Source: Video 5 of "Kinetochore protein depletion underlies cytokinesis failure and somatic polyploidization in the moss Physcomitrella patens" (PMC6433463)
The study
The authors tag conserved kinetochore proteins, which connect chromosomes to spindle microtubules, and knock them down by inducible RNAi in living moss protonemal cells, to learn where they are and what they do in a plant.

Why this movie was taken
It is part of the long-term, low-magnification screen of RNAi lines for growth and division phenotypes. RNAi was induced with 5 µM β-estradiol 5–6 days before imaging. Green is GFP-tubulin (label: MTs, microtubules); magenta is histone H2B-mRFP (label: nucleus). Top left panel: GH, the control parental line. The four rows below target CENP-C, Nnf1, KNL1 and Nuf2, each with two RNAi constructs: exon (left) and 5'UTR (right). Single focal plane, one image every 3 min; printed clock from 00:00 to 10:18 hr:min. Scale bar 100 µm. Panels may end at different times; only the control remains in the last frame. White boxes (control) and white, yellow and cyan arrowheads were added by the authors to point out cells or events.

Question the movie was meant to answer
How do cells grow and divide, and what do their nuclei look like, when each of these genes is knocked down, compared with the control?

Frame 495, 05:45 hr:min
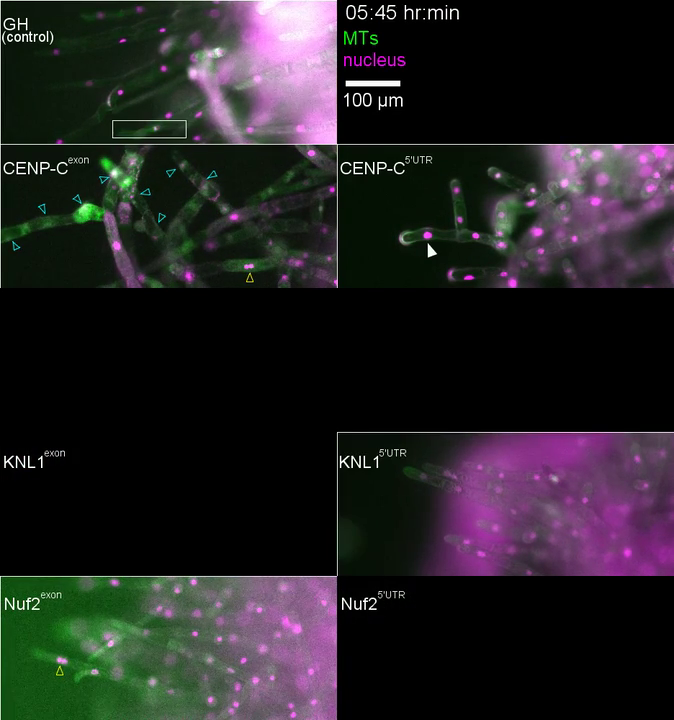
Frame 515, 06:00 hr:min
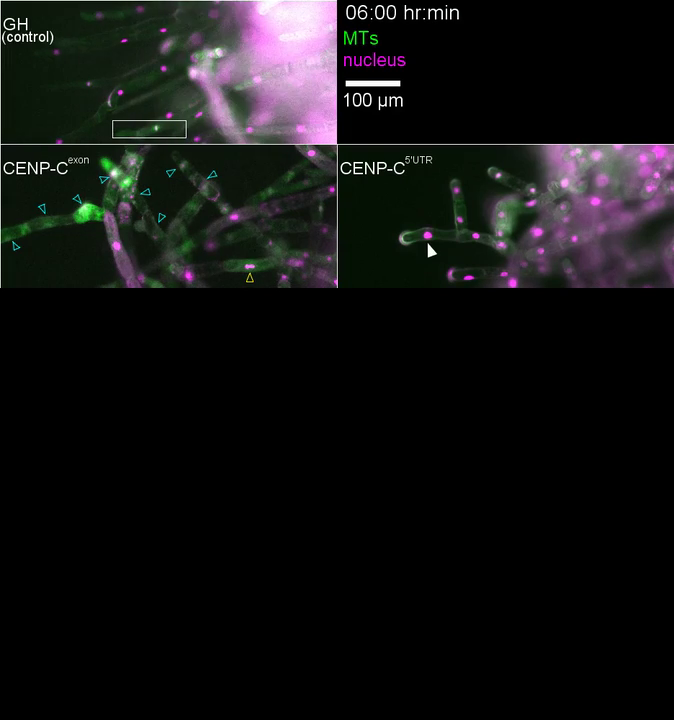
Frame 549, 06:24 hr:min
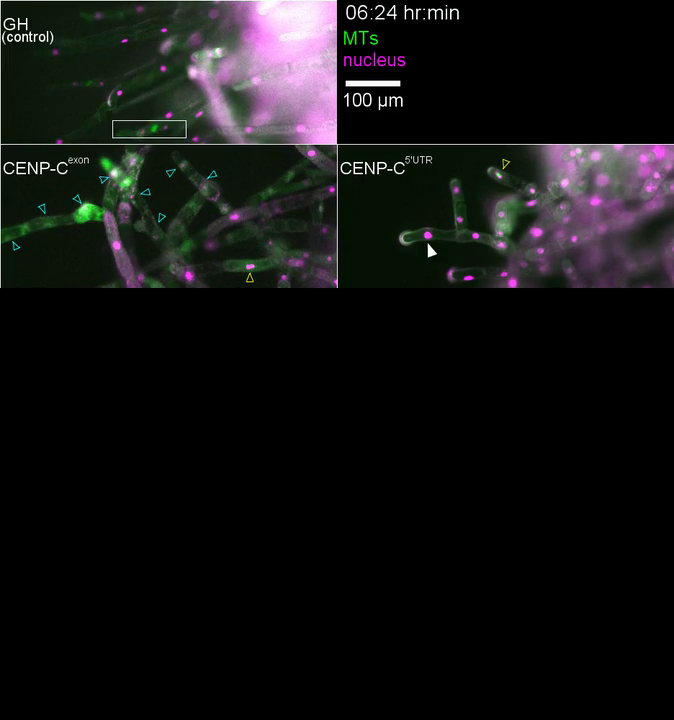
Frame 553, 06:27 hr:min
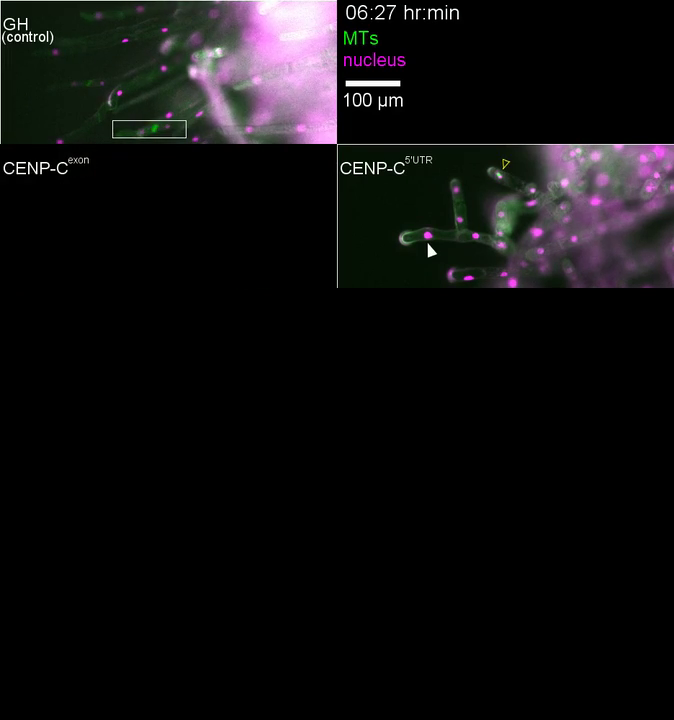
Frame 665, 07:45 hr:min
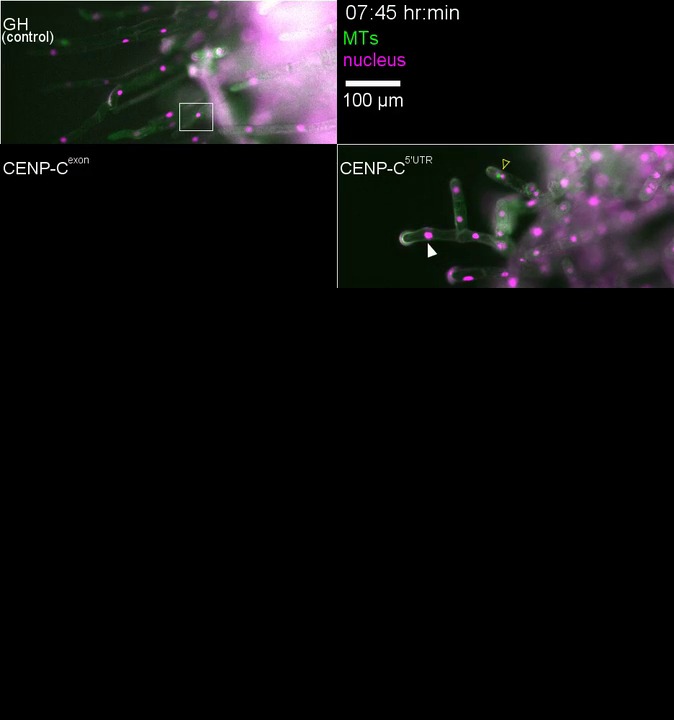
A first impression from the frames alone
A faint chromatin mass rejoins the brighter one, leaving one rounded nucleus. After a mitosis of over an hour, the cell shows a bright basal and a much fainter apical H2B mass at 06:24. Tubulin stays focused between them for over 80 min. By 08:18 one rounded nucleus remains and stays so to the end of the recording. If real, the cell would recover an unequal division by reuniting its chromosomes in one nucleus, giving a near-doubled genome instead of two unbalanced daughters. Nuclear contact, true fusion and the faint mass leaving focus cannot be told apart here.

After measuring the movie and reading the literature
Separated chromosomes regroup after failed moss division
In one moss cell lacking enough of a chromosome-anchoring protein, two chromosome masses part and then drift back into one blob, which is most likely two touching nuclei, a known outcome of failed cell division.

The deciding test, an envelope or mixing marker in three dimensions, does not exist in this movie, so fusion is untested. What can be said is that separated chromatin regroups: 3 of 3 cells measured in Video 5 and 3 of 3 failing cells seen at high resolution in Videos 7 and 9. A further cell, Nuf2 5'UTR, did not clearly regroup in the frames viewed.

The marked apical cell holds one compact chromatin mass from about 05:08 to 06:18. At 06:24 two masses appear with tubulin between them. The tubulin stays a compact spot for about 90 min, then disappears. The masses, 8-13 µm apart until then, close to about 6 µm at 08:18-08:27 and look like one body by about 08:38. The neighbouring cell divides in the same plane and keeps two daughters.

Loss of one mass from focus is less likely but not excluded. The approach is stepwise, the final body lies between the earlier two, and the signal rises from about 3k to 6k. Against this, the neighbour's separate daughters also brighten, so the sum is not proof.

An unequal division is not shown: the apical mass has a lower peak but is broader, and its fitted total runs from equal to about half.

Roundness, the one point for fusion, holds in 1 of 3 measured cells and depends on the method: the elliptical fit gives 1.03-1.25, but segmentation gives up to 1.69. The final body is no larger or brighter than a normal interphase nucleus. The CENP-C exon and Nuf2 exon pairs stay dumbbells. In Video 9 an unequal pair stays as two spheres for about seven hours, then enters one spindle; 0 of 3 high-resolution cells show fusion. The white-marked cell rounds up over hours, but it is saturated.

The source paper already covers this. Its legend marks this type of cell as missegregation with cytokinesis failure, Figures 2 and 3 show close nuclear pairs and polyploid offspring, and its Methods warn that nuclei in multinucleated cells overlap so closely that they resemble one deformed nucleus. Left as new is only a possible shared envelope in this one cell. Plant GEX1/Kar5 fusion factors are expressed mainly in reproduction, so I give this 8%.

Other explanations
(1) One shared envelope or true fusion: about 8%. For: rounder end state in 1 of 3 measured cells; the white-arrowhead cell, marked multinucleated by the authors, goes from aspect ratio 1.95 to about 1.2 (1.36 at the end), but it is saturated at 255. Against: 0 of 3 high-resolution cells show fusion, and Video 9 shows hours of contact without it; final size and signal are not above a normal interphase nucleus, though these cannot measure DNA. (2) The faint mass leaves focus and only the brighter stays: about 8%. For: single plane, broad faint mass, and the neighbour's daughters also brighten without any merger. Against: stepwise approach, merged centre between the two, rise from about 3k to 6k. (3) Compression or dropped channel: about 1%; split and reunion span many good frames. (4) Normal division with a hidden second daughter: below 1%; the neighbour (1 of 1 in this plane) divides about frame 593, shows a phragmoplast and keeps two daughters.

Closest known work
PMC6433463 (opened) is nearest: same event, cell marked by the authors, close nuclear association and genome doubling through cytokinesis failure. Left as new: only the rounded end state of this one cell, with fusion untested. PMC7586128 (opened): plant reproductive nuclear fusion; Physcomitrium has a GEX1 orthologue, but GEX1/Kar5 proteins are induced in the reproductive phase; no protonemal test in the passages read. PMC10609895 (search summary only): review of karyogamy in yeast and plants. PMC4712874 (search summary only): Arabidopsis cytokinesis mutants with multiple, often polyploid nuclei. PMC9957731 (search summary only): cancer cells becoming polyploid by several routes, nuclear fusion included.

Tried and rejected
Whole-window magenta sum: uninformative, includes cytoplasm. Two-Gaussian totals for the faint mass often hit the width limit, so no DNA ratio is given. Elliptical fit of the white-arrowhead cell locked on a wrong object and was replaced by segmentation. KNL1 5'UTR and Nnf1 crops missed or clipped the targets and are not counted; a clipped Nnf1 5'UTR pair seems to draw closer. Video 8 was opened but not inspected before the call budget ran down. Searches found nothing on somatic nuclear fusion in moss closer than the source.

